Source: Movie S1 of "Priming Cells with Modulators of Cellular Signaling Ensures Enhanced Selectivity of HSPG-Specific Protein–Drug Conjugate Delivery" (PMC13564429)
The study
The authors build a protein carrier meant to bind heparan sulfate proteoglycans (sugar-bearing proteins on the cell surface) and deliver a drug to pancreatic cancer cells. They study how normal and cancerous human pancreatic cells handle it.

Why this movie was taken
It is part of the description of the carrier's kinetics on cells. Live hTERT-HPNE cells (a normal human pancreatic epithelial line) are filmed while TriF-HS, a three-unit version of the carrier without drug, is added to the well by the microscope's pipettor. Green (Alexa 488 channel) is TriF-HS, which is fluorescent by itself through its GFP-based scaffold; blue is NucBlue Live, marking nuclei. Single panel; confocal, 63x water objective, 37 °C, 5% CO2. The file's legend gives one image per 1 s; a related figure used 273 ms. No clock or scale bar is visible in the frames supplied; the exact moment of addition and the concentration used here are not stated.

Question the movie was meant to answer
After the protein is added, where does its green signal appear relative to the cells, how soon, and in what form?

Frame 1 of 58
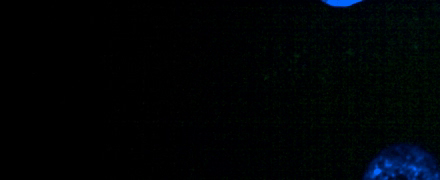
These normal pancreatic epithelial cells carry heparan sulfate proteoglycans, core proteins such as syndecans and glypicans whose long sulfated sugar chains project from the plasma membrane. The dense negative charge of those chains lets cells capture growth factors and other proteins with basic patches, and in other cells many captured ligands are then taken up by endocytosis over minutes. TriF-HS is built to use this site, and its three units could bind several chains at once, slowing its release and perhaps clustering the proteoglycans. The experiment tests whether the carrier coats the surface, gathers in patches or enters the cells, and how quickly.

At present the cells show no recognisable carrier: no membrane is outlined and no bright puncta stand out, so this looks like the state before TriF-HS arrives. The very weak, grainy signal around the nuclei, fading away from them, is probably cell autofluorescence plus detector noise, and may roughly mark the cytoplasm. NucBlue shows parts of two nuclei. The lower one has an interphase look, with brighter foci of compact chromatin and a dark gap that is probably a nucleolus; the upper one is too saturated and cropped to judge. Without a membrane marker, the cell borders remain unknown.

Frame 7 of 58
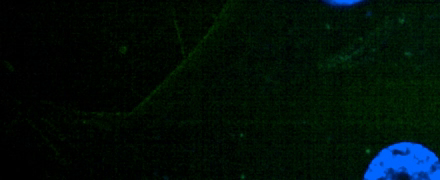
TriF-HS has probably just reached these cells and begun binding their plasma membrane. Nothing changes through frame 5, and frame 6 still shows no outline. By frame 7, about one second later, a thin continuous line marks what looks like a cell margin, with fine straight processes beyond it, probably filopodia or retraction fibres. The diffuse signal also rises, more on the nuclear side of that margin than outside it. Free carrier in the medium should not favour the cell side, so this pattern suggests capture on the broad cell surfaces above or below the focal plane. Binding to accessible heparan sulfate could be this fast, although the movie does not identify the receptor.

The lower nucleus brightens abruptly in frame 6 and its chromatin pattern changes, probably because addition shifted the focus. That shift may contribute to the sharper edges. The scattered puncta, some visible in both channels, are probably autofluorescent granules brought into focus; they are not evidence of uptake.

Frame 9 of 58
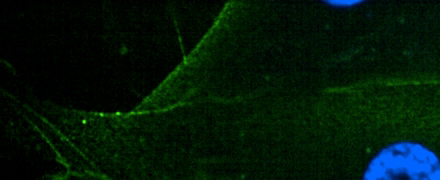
TriF-HS is now clearly accumulating on the plasma membranes, and within about two seconds it outlines at least two neighbouring cells. Their free margins and thin processes brighten steadily while the cell-free medium stays dark, so the cells are concentrating the carrier well above its level in solution. The lower nucleus's chromatin pattern barely changes, so refocusing cannot explain this rise. The grainy sheet behind the margins is probably carrier on thin lamellae, where the upper and lower membranes lie close to the focal plane.

A line running between the two nuclei probably marks the cell–cell border or an overlapping edge. From the free corner, its labelling extends inward between frames 8 and 9, while a separate stretch nearer the nuclei also brightens. Carrier may be diffusing into a narrow cleft and being captured along the way.

Bright puncta at and beside the border strengthen in place. They are probably membrane folds, proteoglycan-rich patches or carrier clusters; seconds is early for endocytosis, and uptake is not demonstrated.

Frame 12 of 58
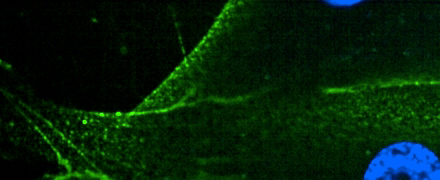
TriF-HS keeps loading onto the membranes over about three seconds, and its coat is turning from a faint grain into distinct speckles. They appear by frame 10 in the thin sheet beside the free corner, then strengthen along the neighbouring cell's margin and between the cell border and the lower nucleus. Some, such as those at the base of the thin process, stay put between frames 11 and 12, so they are not all detector noise. The carrier is probably filling pre-existing proteoglycan-rich patches; its three units could also be gathering chains into clusters, but the movie cannot separate these.

The speckles fade inward from the free margins. Carrier may be diffusing beneath the cells from their edges, or the membrane may simply slope out of focus.

Border labelling also strengthens and forks near the corner, probably where one lamella overlaps another. A dim gap remains between its two stretches, so continuous filling of the cleft is unproven. The nuclei gain no carrier signal, and uptake is still not evident.

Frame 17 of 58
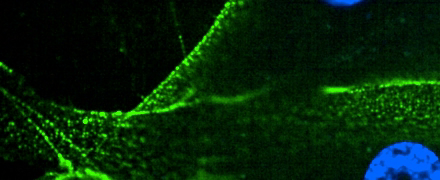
The carrier's coat is still loading, and the new carrier is collecting at discrete sites. Over about five seconds, the fine grain between the border and the lower nucleus resolves into separate, brighter puncta, and the free margin and thin processes become beaded. The puncta gain brightness while the membrane between them stays about as bright as before and their number hardly changes.

The sites that end up as puncta, above all along the neighbour's margin, already stand out above their surroundings in the fainter coat of frame 12. Preferential filling of proteoglycan-rich patches therefore explains most of this. In model heparan sulfate films, proteins with several binding sites such as FGF2 cross-link the chains (PMC4554917), so three-armed TriF-HS could also be gathering mobile proteoglycans, but here the gaps do not empty as simple gathering would predict. Carrier aggregating on the surface also remains possible. The lower nucleus's chromatin stays equally sharp, though the upper nucleus's section is just starting to shrink, so slight refocusing may help sharpen the spots.

The border stretch nearer the nuclei brightens and beads along part of its length, yet the dim gap has not closed. This weakens the idea of carrier advancing along a cleft; the border may simply leave the focal plane there. The puncta could be surface clusters or early pits, so uptake remains unproven.

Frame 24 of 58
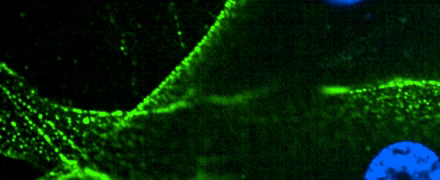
The carrier keeps loading into discrete clusters on the cell surface. Over about seven seconds, the thin lamella at the far end of the lower cell changes from faint grain to clearly brighter puncta, about as many as before, and the fine processes crossing it become strings of beads and short rods. Further binding to occupied sites probably adds most of this signal; multivalent TriF-HS may also be drawing nearby proteoglycans together, but the puncta do not become fewer and I cannot follow any pair through a clear fusion. More than half of the puncta keep their places from frame 21 to 24 while others shift, as expected for assemblies that are slowed but not all anchored.

Some of the change is probably focal drift. The upper nucleus's section shrinks and dims, and the middle stretch of the border blurs and fades while the stretch nearer the nuclei still brightens. At the same time the lamella's opposite edge and beaded tracks in the cell-free area emerge, and the neighbour's margin begins to show past the lower cell's edge. The plane has probably moved toward the substrate, where retraction fibres or shed matrix would lie.

The nuclei remain unlabelled, and no punctum visibly moves inward, so uptake is still undemonstrated.

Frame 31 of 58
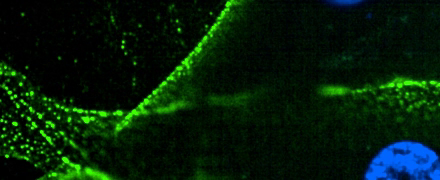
Loading of the carrier onto the thin lamella is now levelling off. The lamella's signal, which rose by more than half between frames 16 and 25, gains less than a tenth from frame 25 to 31, although its edges still resolve from haze into separate beads up to about frame 27. Accessible sites in the focal plane may be nearly filled, or focal change may be offsetting further binding.

The clusters are slowed rather than frozen. Most of the brighter beads, including the rows along the processes, hold their places, but many of the fainter puncta between them shift over a few seconds. Those faint ones may be small carrier–proteoglycan complexes still moving in the membrane, while larger assemblies are anchored or more heavily cross-linked.

The focal plane is probably still drifting toward the substrate: the cell border and the puncta near the lower nucleus blur while the beaded tracks on the cell-free substrate sharpen, so the dimming there need not mean carrier is released or internalised. This drift also brings the neighbouring cell's margin, crossing the lower cell's edge, into focus as a sharp, beaded tip. That supports overlapping lamellae, with the neighbour probably tucked underneath, and shows that carrier reaches at least the edge of the overlap. No punctum visibly travels inward, and the nuclei remain unlabelled.

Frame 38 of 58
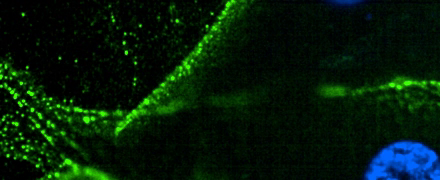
The carrier's clusters on the thin lamella mostly hold, but they still make short-range adjustments. The lamella's lower edge breaks from a nearly continuous line into separate beads by frame 35. Near its upper edge, two neighbouring puncta draw apart around frames 30–32, close up by frame 35 and then sit side by side as one elongated spot. The same pair had already looked like one elongated spot before it parted, so this is two clusters jostling within reach of each other, perhaps loosely tethered, rather than evidence of coalescence.

The neighbouring cell's single beaded margin gives way to a wider band of fine puncta extending inward. The focal plane is probably reaching its underside, because puncta on the cell-free substrate brighten together while the inner border and nearby spots soften and the chromatin pattern shifts. Carrier spreading beneath the cell from its edge could also contribute. Some substrate puncta lie in rows, as expected if retraction fibres bind carrier; many others are scattered and could be deposited matrix or carrier aggregates stuck directly to the substrate. No punctum clearly travels inward, so uptake remains undemonstrated.

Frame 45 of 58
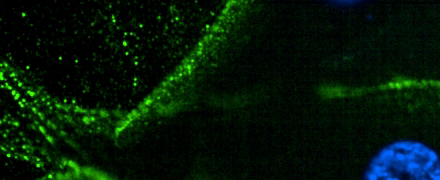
The carrier's brighter clusters hold their places: over about seven seconds I see no new coalescence, release or clear inward movement among them, although fainter puncta on the thin lamella still shift. At the inner border, the same three bright puncta keep their order and spacing while they soften and dim together, and the spots between them and the lower nucleus fade in parallel. Endocytosis would more likely remove clusters one by one. The shared fading, while puncta on the cell-free substrate still brighten slightly, points to continued focal drift toward the substrate rather than bleaching or general loss of carrier.

The neighbouring cell's band of fine puncta widens inward as its edge loses its crisp line, probably because more of its underside enters the focal plane. The lower cell's lamella blurs over the same seconds, which fits the idea that it lies over the neighbour's tucked-in tip. Carrier therefore seems to reach at least the outer strip of the neighbour's underside, but drift prevents me from telling whether it is still spreading there. Uptake remains undemonstrated.

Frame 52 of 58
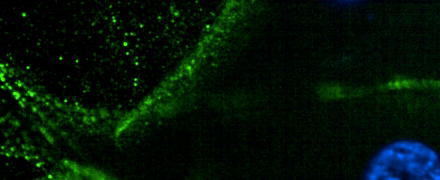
The carrier's brighter clusters keep their places, with no new coalescence or inward movement. About 45 s after it arrived (at the legend's 1 s per image), TriF-HS still marks mainly cell margins, the cell–cell border and the substrate, and the nuclei remain unlabelled. The brightest clusters at the inner border stay in position while the whole stretch blurs and loses about a quarter of its signal, so nothing suggests that the cell is pinching them off one at a time. Multivalent binding probably holds them in place, although stable positions could also hide exchange with free carrier.

The neighbour's band of fine puncta broadens inward and becomes hazier, the lower cell's lamella softens and the nuclei dim and blur, while puncta on the cell-free substrate stay sharp and lose little brightness. Continued focal drift toward the substrate explains this better than carrier loss, which should not spare the substrate selectively unless the cells alone were releasing or internalising it.

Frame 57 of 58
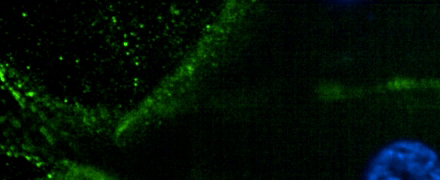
The carrier still sits in clusters at the cell surface and on the substrate, while everything in view fades. Signal on the lamella and border falls by about a fifth to a quarter in five seconds, the upper nucleus drops out of the focal plane, and the substrate puncta now dim too, without leaving their places. The plane is probably passing to or below the substrate; bleaching may add to the loss, and neither means that cells have released or taken up carrier.

On the lower cell's thin lamella, the bright pair of puncta near the upper edge swings into one short rod by frame 56 without gaining signal, and beads along the adjacent process blur into a streak. A tilt or movement of the process, or the changing focus, explains this at least as well as TriF-HS joining clusters.

About 50 s after arrival (at 1 s per image), TriF-HS has labelled margins within seconds, then become puncta whose brighter members largely hold their places. This fits fast capture and multivalent retention, probably on heparan sulfate, though no competitor or enzyme test here identifies the receptor. The nuclei remain unlabelled and no punctum visibly travels inward; a branched heparan sulfate-binding peptide entered breast cancer cells within a few minutes of binding (PMC7663799), so uptake may need longer than this movie lasts.

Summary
Heparan sulfate chains on normal pancreatic epithelial cells offer dense negative charge that the three-unit carrier TriF-HS is built to grip. Times use the legend's 1 s per image. No carrier is recognisable through frame 6. At frame 7 it labels a cell margin and fine processes, and by frame 9 (2 s later) it outlines two neighbouring cells while the medium stays dark, so the cells concentrate it. By frame 12 (5 s) the grainy coat is turning speckled; by frames 17–24 (10–17 s) separate puncta and beaded processes dominate. Many of these sites already stand out in the early coat, so filling of proteoglycan-rich patches explains much of the pattern; three-armed cross-linking may add to it. Loading on the thin lamella levels off by about frames 25–31. Brighter puncta increasingly hold their places while fainter ones still shift; no pair clearly fuses. From about frame 17 the focal plane drifts steadily, probably toward the substrate, revealing the neighbour's underside and substrate puncta, and by the end nearly everything fades. The later dimming of the border therefore does not show release or uptake. The carrier remains mainly at cell surfaces and on the substrate about 50 s after arrival.

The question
TriF-HS appears first at free cell margins and thin processes, within about one second of its first detectable signal (frames 6–7), then along the cell–cell border (frames 8–9). It begins as thin lines and faint grain and becomes puncta and beads within 5–17 s (frames 12, 17 and 24); where they stay in focus, the brighter ones persist to the end. It gives no nuclear signal, and no punctum visibly travels inward. The movie answers location and form clearly, but timing only partly, because the moment of addition is unstated. It cannot exclude early endocytosis without a membrane or endosome marker, and it does not identify heparan sulfate as the receptor.

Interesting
First, the coat becomes punctate within seconds. Heparan sulfate sites for FGF2 are already clustered around fibroblasts (PMC3398970), and FGF2, with three binding sites, cross-links heparan sulfate films (PMC4554917), so fixed patches and cross-linking are both plausible. Here spots brighten without becoming clearly fewer on the thin lamella, which favours filling; my confidence that active clustering contributes is low to moderate. Compare a one-unit carrier with TriF-HS at locked focus, co-imaging a tagged syndecan, with and without heparinase.

Second, puncta lie on the cell-free substrate, some in rows. Cells may leave heparan sulfate-bearing matrix or retraction fibres that also capture carrier. The puncta are clear and brighten together, as refocusing would make them do; their origin is uncertain, since aggregates may stick directly. Compare cell-free wells, heparinase-treated wells, and staining for perlecan and membrane remnants.

Third, the neighbour's labelled tip seems tucked beneath the lower cell (visible from about frame 24), with puncta extending under its outer strip (frames 31–57). Carrier may enter narrow spaces under cells, which would matter for delivery in packed tissue. Overlap is likely; inward spread is unproven given the drift. Fast z-stacks or TIRF, with a similarly sized non-binding GFP control, would separate diffusion, binding and refocusing.

